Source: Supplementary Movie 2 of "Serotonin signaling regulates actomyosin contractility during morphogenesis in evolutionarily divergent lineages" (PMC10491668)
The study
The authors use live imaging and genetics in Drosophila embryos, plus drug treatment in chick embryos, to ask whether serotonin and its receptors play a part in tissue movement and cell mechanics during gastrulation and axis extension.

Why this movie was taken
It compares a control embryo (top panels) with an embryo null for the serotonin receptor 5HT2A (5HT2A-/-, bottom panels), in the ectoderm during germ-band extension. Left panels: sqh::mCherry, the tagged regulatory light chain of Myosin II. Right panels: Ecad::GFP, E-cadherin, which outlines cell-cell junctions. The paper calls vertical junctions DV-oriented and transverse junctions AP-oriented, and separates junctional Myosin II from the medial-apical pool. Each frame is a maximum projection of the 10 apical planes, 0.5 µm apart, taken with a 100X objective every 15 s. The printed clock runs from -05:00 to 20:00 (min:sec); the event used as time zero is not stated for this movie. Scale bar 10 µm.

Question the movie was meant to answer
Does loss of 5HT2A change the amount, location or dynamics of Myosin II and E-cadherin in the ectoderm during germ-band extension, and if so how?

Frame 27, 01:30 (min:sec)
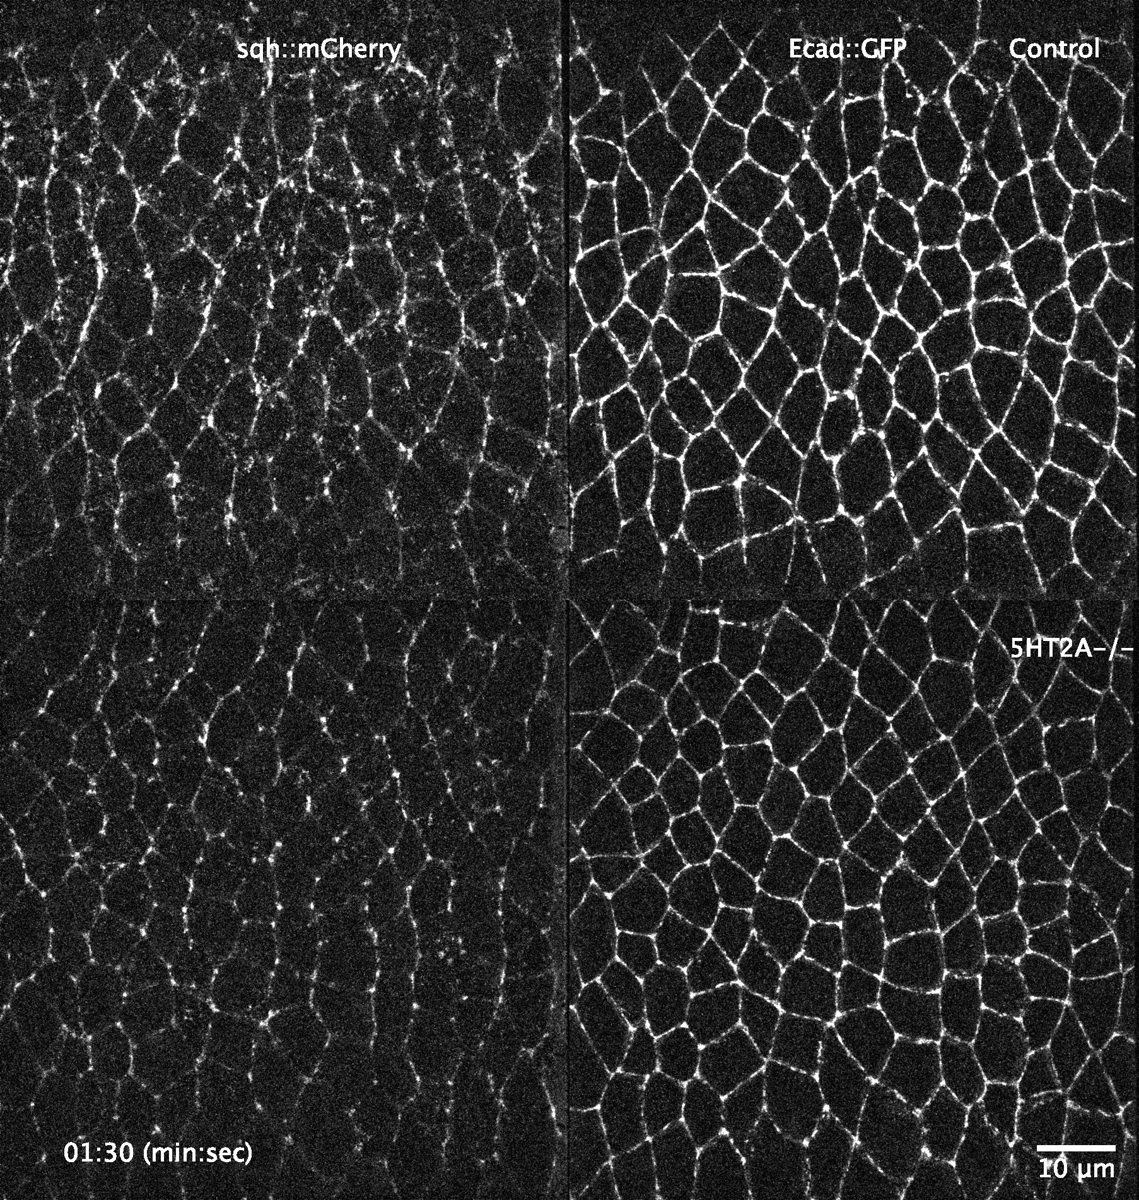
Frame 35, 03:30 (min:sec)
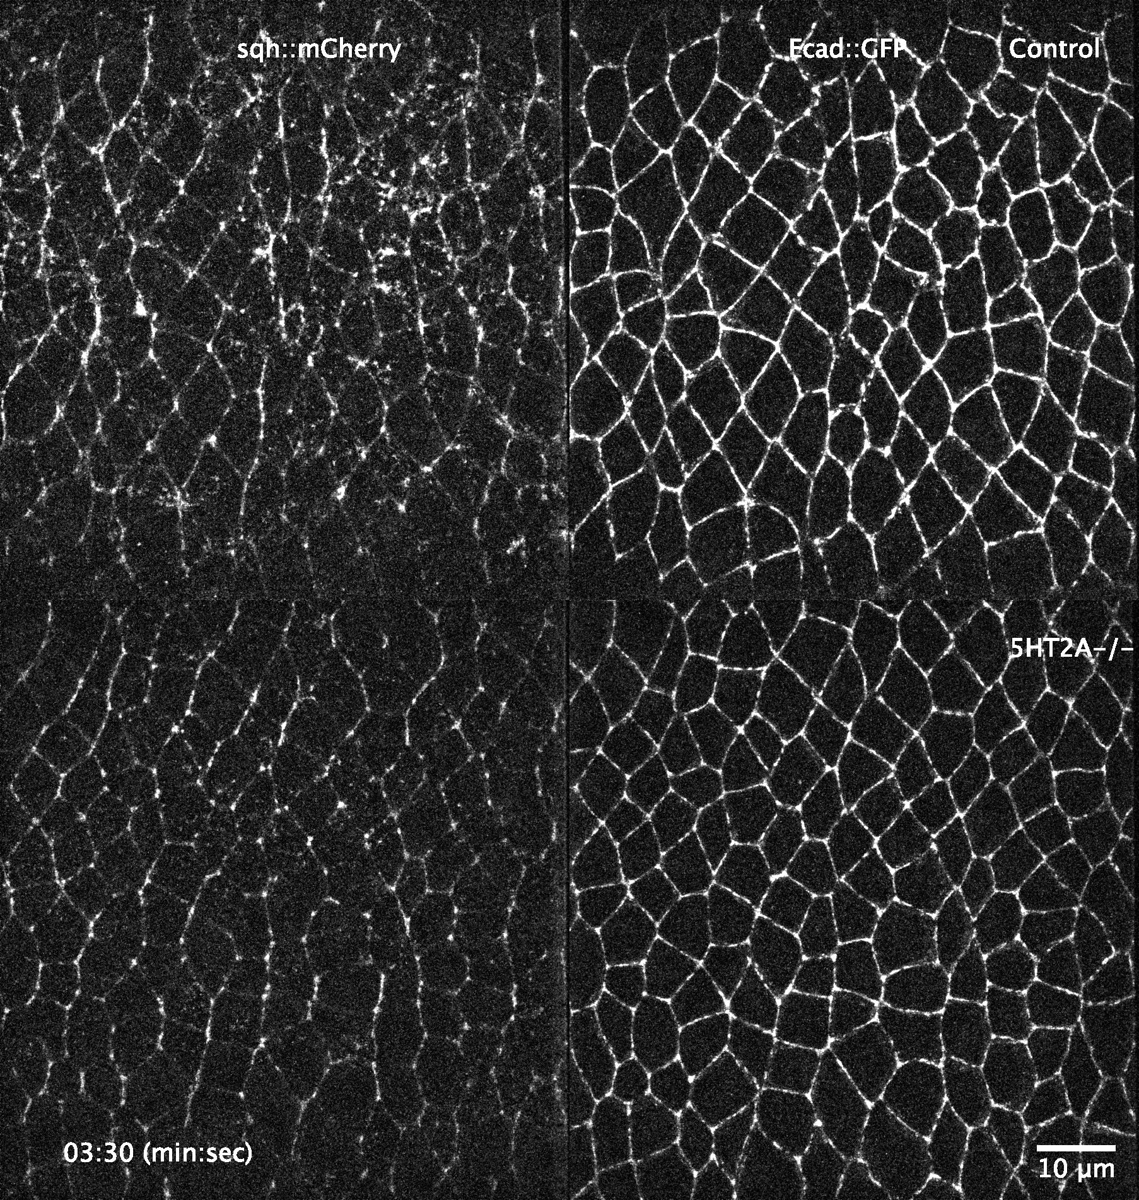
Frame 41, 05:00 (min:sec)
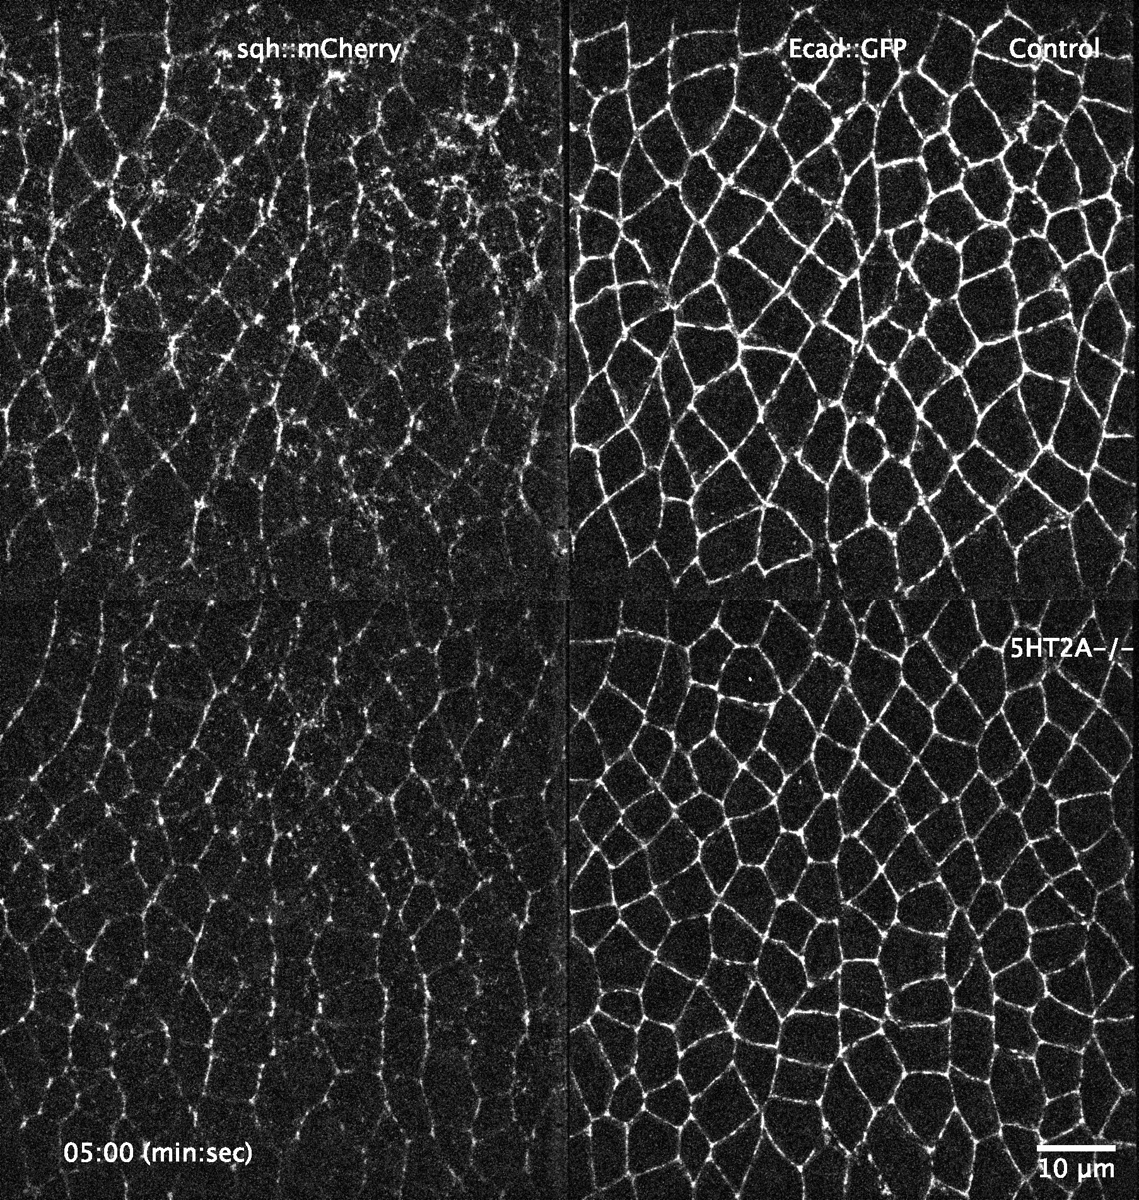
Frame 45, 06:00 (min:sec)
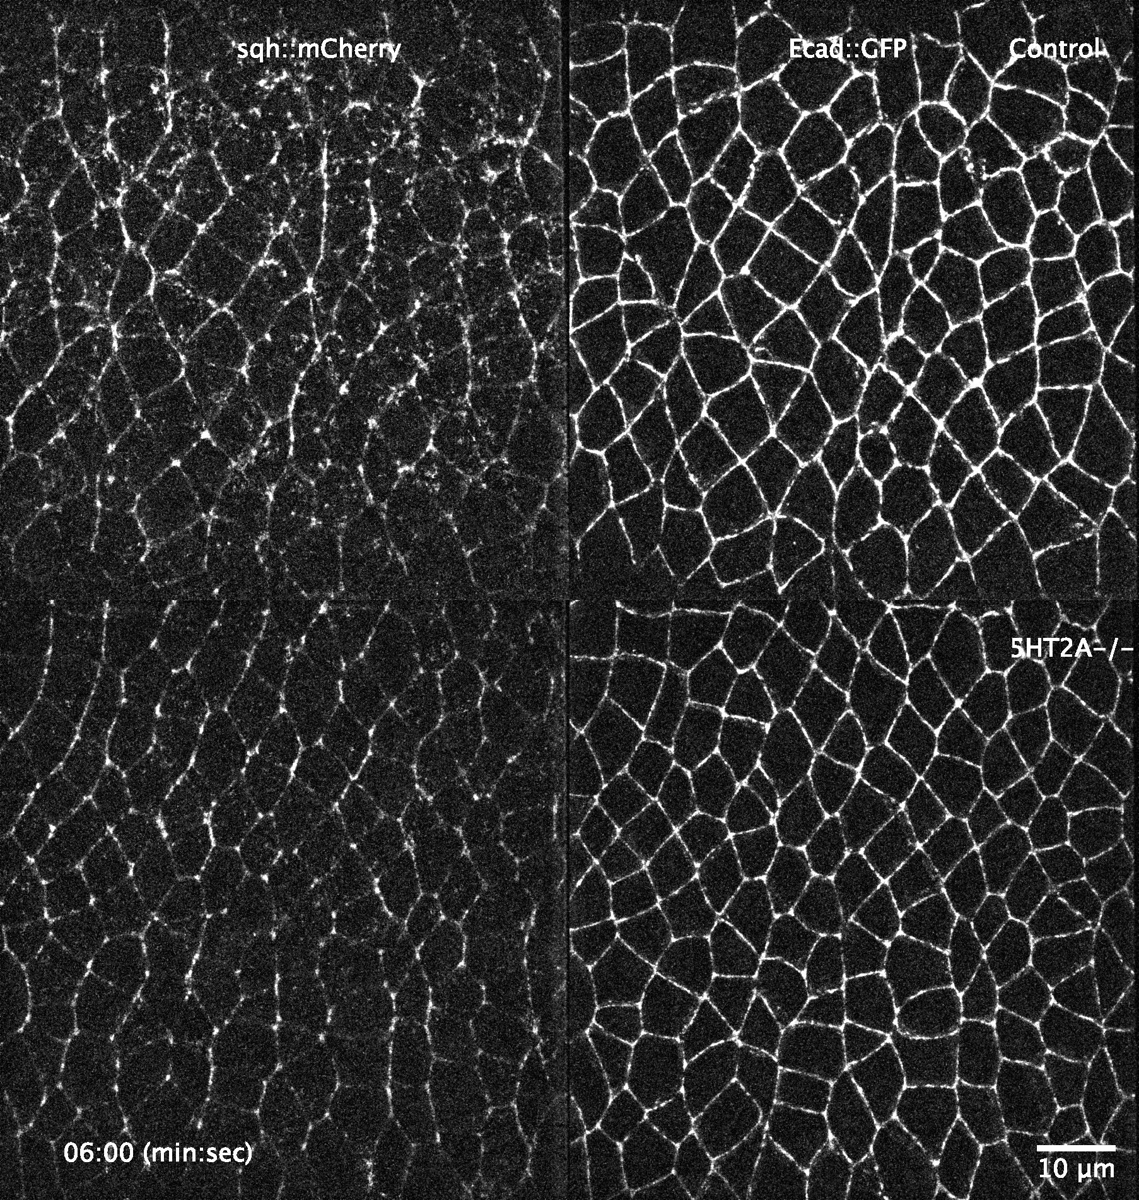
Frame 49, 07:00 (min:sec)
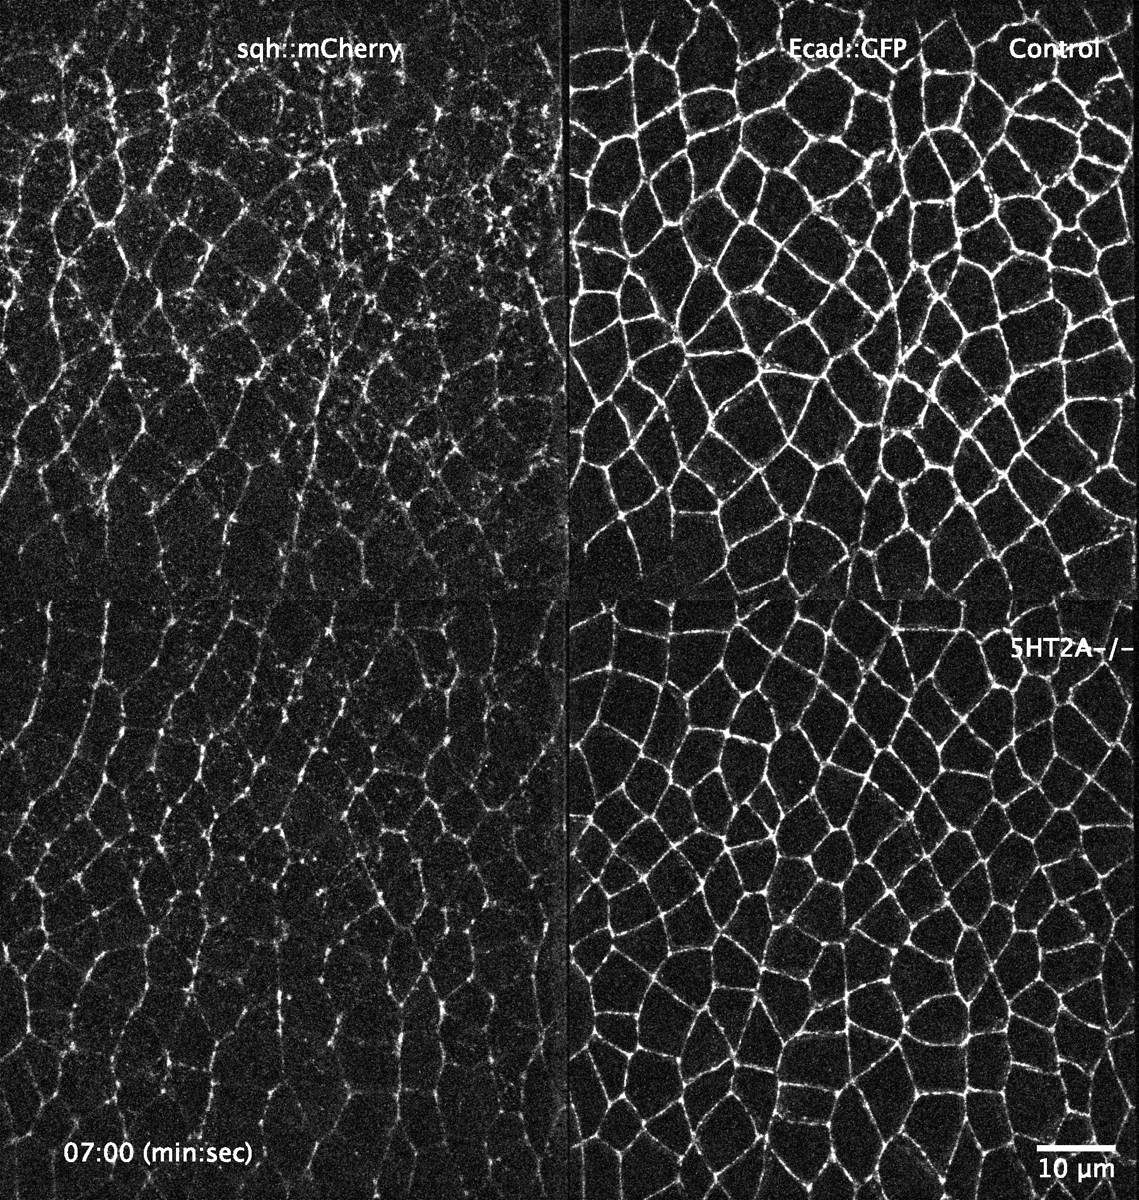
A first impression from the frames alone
Medial Myosin II bursts recur in one DV-running band of cells that seems to travel with the tissue. In the frames, control medial clusters are not evenly spread. Dense clusters recur in the centre at about 01:15-02:00, in the right half around 10:00 and 12:45, and near the right side at 16:15-20:00. Over the same period the left often keeps clear DV lines around emptier apices. Small, crumpled apices occupy the same zone. The rightward progress resembles the AP tissue shift, so this may be a fixed group of cells and not random pulsing. Earlier work reported pair-rule striped expression of this serotonin receptor in early fly embryos. Inference: the band could be a receptor-rich stripe, which would make the mutant deficit regional and not a uniform loss. The bursts at 05:00, 09:00 and 11:15 were broader, so the band is only a bias.

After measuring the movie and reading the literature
Medial myosin is richer in posterior cells
In the late part of five out of five control fly embryo movies, cells in the right (taken as posterior) half of the filmed ectoderm carried more contractile myosin over their apical surface than cells in the left half; whether this zone is a fixed group of cells carried along by the tissue is only partly supported.

Two tests this idea needs could not be run: no movie carries a receptor or stripe marker, and the AP position of each field is not given. A third, whether the zone's edge moves with the tissue, came out for in two of five controls only.

The first reader saw medial myosin bursts recurring in one DV-running group of control cells that drifted rightwards with the tissue. The uneven distribution is real. From about frame 21 the centre and right of the control field carry up to about twice the bright medial signal of the left. The zone's centroid moves from x=298 at frame 25 to 450 at frame 95, but a tissue line started at frame 45 gets to 521, so it lags. The pattern is best preserved over ten minutes at 0.75 to 1 times tissue flow (about 0.5, against 0.24 in fixed coordinates). The fitted edge is nearly still until frame 67 and then moves. Cells keep their rank (rho 0.45, n=64), but so do mutant cells in a static pattern (0.51, n=83). Cells travel about 340 px down the field, so the zone is partly refilled.

It is not clearly a stripe. Corrected for DV position and cell size, medial myosin is higher on the right in five of five controls, four of them independent of the movie that suggested it (p = 0.06 one-sided for those four). Junctional myosin falls to the right in four of five controls, so brighter imaging there is not the simple answer. But junctional signal also falls to the right in four of five test panels, so I do not claim an exchange between pools. Edge shift matches tissue in Movies 4 and 5, partly in the main movie, and not in Movies 3 and 14. The pattern in the Movie 5 control is preserved slightly better in fixed than in full tissue coordinates at ten minutes.

The best reading is a regional AP difference in medial myosin, cause untested. One 5HT2A-/- and one Trh01 embryo lack or reverse it, one 5HT2A++ and one Trh++ show it, and one 5HT2B-/- is weak. With one embryo each and low medial signal in the first two, serotonin dependence is only a suggestion.

The source paper plots field means without an AP profile in Figs 1 and 2; its supplementary figures were not available. The nearest opened result is a posterior-rising gradient of cell elongation (PMC4636290); striped junctional myosin is known. What is left as new is the right-high medial bias in five control movies. Wide-field movies with a parasegment marker and matched AP position would decide.

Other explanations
1. Optical left-right bias or embryo curvature, about 20%. For: signals fall at the right edge in most panels; part of the pattern is image-fixed. Against: the medial rise goes against that fall, and 5HT2A-/- and Trh01 have the reverse slope.
2. Receptor-rich pair-rule stripe (first reader), about 8%. For: the high zone shifts right in the main control and the 5HT2A null embryo lacks it. Against: a broad domain, always on the right in five of five controls. No receptor or stripe marker exists in these movies, so the required test cannot be run.
3. Small apices contain more junctional spill, about 5%. For: area rho -0.55. Against: the difference survives area correction.
4. Random pulses, about 5%. Against: persistence about 0.5 over 10 min in the main control and repeat in four of four other controls.
5. Local stage-dependent contraction such as neuroblast ingression, about 2%. Not testable without markers.

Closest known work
Nearest opened: PMC4636290 (2015, passages): AP gradient of cell elongation rising posteriorly in the germband, caused by endoderm invagination. Same direction, but cell shape and tension, not medial myosin in germband cells.
PMC4915814 (Tetley 2016, passages): striped cell identities set junctional myosin within each parasegment. Same axis, other pool.
PMC5843464 (Streichan 2018, passages): whole-embryo myosin maps; DV gradient of anisotropic apical myosin; no AP medial profile in the passages seen.
PMC11081494 (2024, passages): quantifies junctions, mentions medial pool.
Abstract openings only: PMC9672098, PMC9687003, PMC11034934. The receptor pair-rule report was not found by search, so it stays unverified.
Left as new: the right-high medial bias in five of five control movies, not its cause.

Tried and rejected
Single narrow stripe: profiles are a broad right-hand domain. Constant relation to a parasegment cable: patch about 70 px anterior of the right cable in main at frame 92 (by eye), posterior of visible cables in Movie 5 control. Small-cell spill: survives area correction. Medial-junctional exchange as a firm claim: dropped, because junctional signal also falls to the right in test panels without the medial bias. Tissue-attached edge as a general claim: dropped, 2 of 5 controls. Frozen or repeated frames: none; saturation under 0.6% in the control. Checks timed out and were rerun. In Movies 3 and 14 the tissue line runs out of the field, so its positions there are partly extrapolated.

